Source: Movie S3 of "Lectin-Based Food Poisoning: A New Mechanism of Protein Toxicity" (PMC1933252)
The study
The authors make disruptions in the plasma membrane of cultured cells and gut tissue, by laser or by scratching, and test whether plant lectins, proteins that bind cell-surface sugars, affect what happens afterwards.

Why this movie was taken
It is the concanavalin A (ConA) condition in a set of laser-wounding movies comparing calcium conditions and different lectins. Cultured BS-C-1 epithelial cells were treated with ConA and wounded with an infrared laser at 37 °C in medium containing FM 1-43 (green). This dye fluoresces in membranes but does not cross an intact bilayer, so rapid internal staining after wounding reports dye entering through a disruption. White arrows mark the wound sites; the paper says wounds are made at the second frame. Single panel, confocal time-lapse. The paper gives 15 s between frames and 5 min in total, which does not exactly fit the file's 26 frames. No clock is printed. Scale bar 10 µm.

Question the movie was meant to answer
In ConA-treated cells, where does FM 1-43 staining change after laser wounding, how far does it extend, and how does it change over time?

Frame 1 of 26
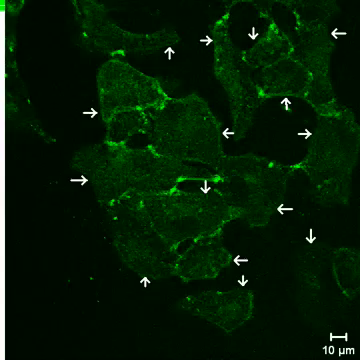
These BS-C-1 cells, a monkey kidney epithelial line, grow as small islands in which each cell depends on an intact plasma membrane to keep out calcium and the dye FM 1-43. In other cultured cells, calcium rushing through a tear triggers vesicle exocytosis and membrane fusion, which usually reseal the hole within seconds to a minute or two. ConA, which is not itself visible here, binds mannose-rich glycans on surface glycoproteins. Being multivalent, it could crosslink them and perhaps hinder the membrane movement or fusion that repair needs. The laser will test this at about fifteen arrowed sites, mostly on free cell margins. A cell that reseals should take up a limited amount of dye near its wound, whereas one that stays open should keep filling as dye reaches its internal membranes.

At this point the cells appear unwounded and their membranes are holding. FM 1-43 is strongest along cell-cell contacts, where two membranes lie side by side and may fold, and in scattered puncta that are probably membrane folds or endocytosed vesicles. The cell bodies carry only a faint, fairly even haze, perhaps from surface membrane within the optical section and slow endocytosis. No arrowed margin shows a bright internal patch, so this frame is the baseline.

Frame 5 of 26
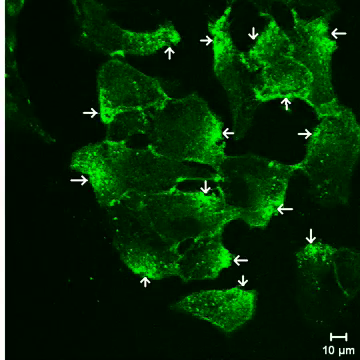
The laser has torn the plasma membranes, and FM 1-43 is entering the wounded cells and lighting up membranes inside them. Puncta first appear beside several arrows in frame 2, the stated wounding frame. By frame 3 most wounded margins carry dense patches, which keep brightening and spreading inward through frame 5. The dye probably binds vesicles and endoplasmic reticulum close to the tear, which slows its spread and leaves a gradient across the larger cells. The small isolated cell is already stained throughout, probably because it has less cytoplasm to cross. Uptake is uneven: the cell beside the large gap gains only weak staining, perhaps from a smaller tear or faster closure.

Staining largely stops at cell borders, and unarrowed cells stay dim, so each cell takes up dye through its own wound. The continuing rise suggests that many tears are still open, although dye already inside could also still be redistributing. Whether ConA is blocking repair depends on whether staining levels off.

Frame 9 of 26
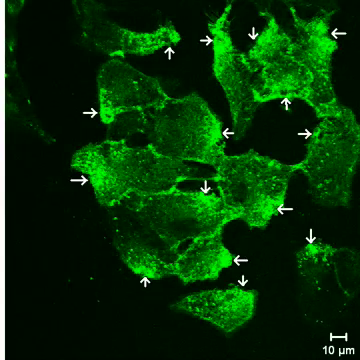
Most of the wounded cells are still filling, so dye that entered at the tears is now reaching membranes far from them, as expected if many ConA-treated cells have not resealed. In the central island, FM 1-43 spreads beyond the wound-side patches and leaves dim ovals that are probably nuclei, which have few internal membranes to bind dye. The slender cell beside the large gap fills down into its tail from frame 8.

The cell next to the central slits brightens steadily from frame 5 to frame 9, until the side farthest from its wound has about doubled its staining. Its unwounded upper margin becomes knobbly over the same frames, perhaps by ruffling or blebbing.

Not every cell behaves this way. The dim arrowed cell at the island's upper left has added almost nothing to its wound patch since frame 5, and the arrowed cell at the lower right keeps a confined patch above a dark interior. Both suggest small or closed tears. Roughly a minute and a half after wounding, redistribution of dye already inside could explain some spread, but sustained gain across whole cells, while the unarrowed cell at the far left stays dim, favours continued entry.

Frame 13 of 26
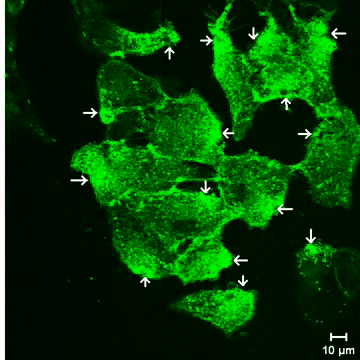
Most wounded cells are still taking up FM 1-43 more than two minutes after injury, well past the time when many cultured cells would have resealed. The rise is gradual, with no clear plateau. In the central island, dye moves inward from the wound patches and fills cytoplasm that was dim, most clearly in the lowest left cell, while the probable nuclei stay darker. The slender cell's tail also brightens strongly. Because the wound-side patches stay bright while distant regions gain, continued entry through open tears explains this better than redistribution alone.

The cell beside the large gap now brightens across its body, which weakens my earlier suggestion that its tear closed fast; a small, persistent leak is more likely. The small isolated cell shows faint rounded blebs by its wound, perhaps membrane detaching from a weakened cortex.

The lower-right arrowed cell and the dim arrowed cell at the island's upper left still keep confined patches, so they may have resealed despite ConA. The unarrowed cell at the far left stays dim, arguing against a general rise in staining.

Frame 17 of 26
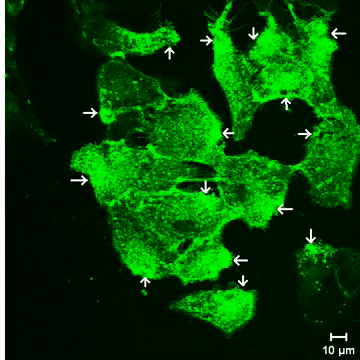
The leaky cells are still gaining FM 1-43 roughly three to four minutes after wounding, but more gradually, as dye reaches their remaining dim cytoplasm. In the two lowest left neighbours of the central island, staining thickens inward from each wound, while the probable nuclei stay darker. The cell beside the large gap and the round-edged cell above the slits also brighten modestly. Because wound-side patches remain intense as these interiors fill, ConA-treated cells probably still have open tears.

The slower change need not mean repair. Membranes near the wounds may be approaching full dye loading, and the brightest cells are near display saturation, which could hide further uptake.

The small isolated cell keeps its blebs without clear growth, so its cortex is not visibly deteriorating further. The lower-right arrowed cell and the dim arrowed cell at the island's upper left still confine their patches, strengthening the case that these wounds closed or were small. Failure to reseal is therefore common here, but not universal.

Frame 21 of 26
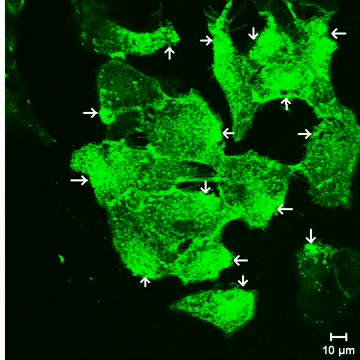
FM 1-43 uptake has slowed further in the leaky cells, roughly four to five minutes after wounding. Slight gains continue in the cytoplasm farthest from the wounds across the central island, most in its lowest left cell and also in the round-edged cell above the slits. In the elongated cell above the island, staining has crept only a few micrometres further in this interval, to about 40 µm from the wounded tip, and most of its body is still dim. Wound-side patches barely change.

This near-plateau does not show that the tears have closed. Dye stays bound to internal membranes, so a cell that sealed late and one that is still open but nearly loaded would look alike, and the brightest regions are close to display saturation. The lasting gradients probably combine slow spread with denser membranes in some regions.

The lower-right arrowed cell and the dim arrowed cell at the island's upper left still hold small patches, which favours early closure or small wounds there. The leaky cells keep their outlines and contacts, so over this time the injury has not visibly made them retract or detach.

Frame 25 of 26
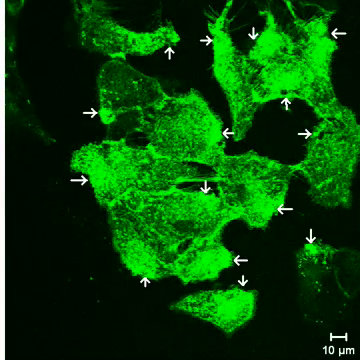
Most wounded cells are now close to a steady state, roughly five minutes or more after injury, but the elongated cell above the island enters a new phase. FM 1-43 had been creeping slowly out of its wounded arm. From frame 23 its dim body brightens all together, gaining from about half again to a full doubling by this frame, and the part farthest from the wound gains at least as much as the nearer part. Simple spread from the arm should fill the near part first, so this is probably not just the same front moving on. Dye may have reached a connected membrane system such as the endoplasmic reticulum, or entered through another leak beyond the field; a local focus change is also possible. Its staining is clearly not confined, so this cell gives no evidence of resealing.

The dim arrowed cell at the island's upper left and the lower-right arrowed cell still hold local patches, and the unarrowed cell at the far left stays dim. Most wounds therefore led to prolonged, often cell-wide staining, which fits widespread repair failure under ConA. Attributing that failure to the lectin needs the untreated comparison, and this plateau cannot show whether tears remain open now.

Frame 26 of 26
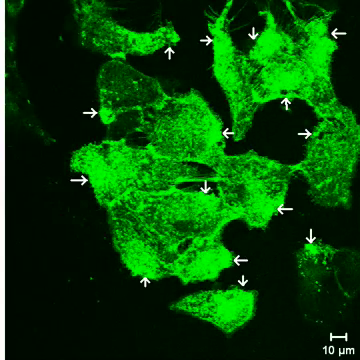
Most wounded cells show no clear further change over this last interval, so FM 1-43 loading has largely levelled off by about five to six minutes after injury. The elongated cell above the island is the exception: its body keeps brightening, as it has in every frame since frame 23, so dye is still reaching new membranes there. The stained cells of the central island also look slightly brighter, but they do so together in a single frame, which cannot be told from an imaging fluctuation.

The final pattern records how much dye each cell admitted. Most wounded cells are stained far beyond the tear, with the densest signal usually still on the wounded side and the probable nuclei darker. The dim arrowed cell at the island's upper left and the lower-right arrowed cell keep local patches, so they probably resealed or had small wounds. The fast early influx followed by minutes of slower filling fits prolonged leakage in most of these ConA-treated cells. The plateau itself could reflect late closure, dye-loaded membranes or display saturation, and only the untreated comparison can tie the leakage to ConA.

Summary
A cell with a torn plasma membrane normally reseals through calcium-triggered exocytosis and membrane fusion, in other cells within about 30 s [PMC4814109]. FM 1-43 reports how well that barrier holds, because rapid staining of internal membranes means dye entered through a wound. Before wounding (frame 1), dye marked mainly cell contacts and puncta. Puncta appeared at the arrowed margins in frame 2, and dense patches had formed by frame 3, about 12–15 s later. By frame 9 (about 1.5 min), dye had filled the small isolated cell and much of several larger cells. Filling continued through frame 17 (3–4 min), then slowed to a near-plateau in frames 21–26 (about 4–6 min), except in the elongated cell above the island, whose body brightened late. The densest staining usually stayed on the wounded side, and the probable nuclei stayed darker. Two arrowed cells, at the island's upper left and at the lower right, kept mostly local patches. The wounded cells largely kept their outlines and contacts. ConA may crosslink surface glycoproteins and so hinder repair, but that mechanism is not visible here.

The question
Largely answered. Staining starts at the arrowed margins (frames 2–5) and spreads inward, reaching most of the cytoplasm of most wounded cells, often tens of micrometres from the wound (frames 9–17). It rises fast, then slowly, and nearly levels off (frames 21–26). It largely respects cell borders, and the unarrowed cell at the far left stays dim. In the paper's movie of untreated cells in calcium, eight of nine wound sites stop brightening by about the ninth frame, and staining stays mostly near the wounds. Its calcium-free cells fill for minutes, as here, and so do cells given another lectin, WGA; with the lectin UEA most wounds stay local, although one cell fills. This comparison supports failed resealing under ConA, although each condition is one field and display settings may differ. Redistribution, dye-loaded membranes and display saturation still obscure when or whether individual tears closed, and the frame interval is uncertain.

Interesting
1. Two arrowed cells confine their staining while most others fill (frames 9–26). The patch at the island's upper left nearly stops growing by frame 5, much like wounds in the untreated movie. The lower-right cell was dim from the start, perhaps partly out of focus, so it is weaker evidence. They may have repaired despite ConA, received smaller wounds, or bound less lectin; confidence in the difference is high, in its cause low. Labelled ConA, matched laser doses and a second dye added late would separate these.

2. In the elongated cell above the island, dye fills about 30 µm of the wounded arm by frame 5, then creeps only about 10 µm further by frame 21. From frame 23 the distant body brightens all together, rather than from the arm outward. Membrane binding probably explains the slow creep; the late step suggests another route, such as a connected membrane network or a leak outside the field; confidence is moderate in the pattern, low in the cause. Removing external FM 1-43 midway, or bleaching the body before the step, would distinguish entry from redistribution.

3. Small unstained spots lie beside some wounds, notably at the upper margin of the large gap, where one is clear from about frame 6 and persists to frame 26 as its surroundings fill. They could be vacuoles or laser-damaged cytoplasm; confidence is low. Electron microscopy, or a fluid-phase tracer with faster imaging in depth, could identify them.

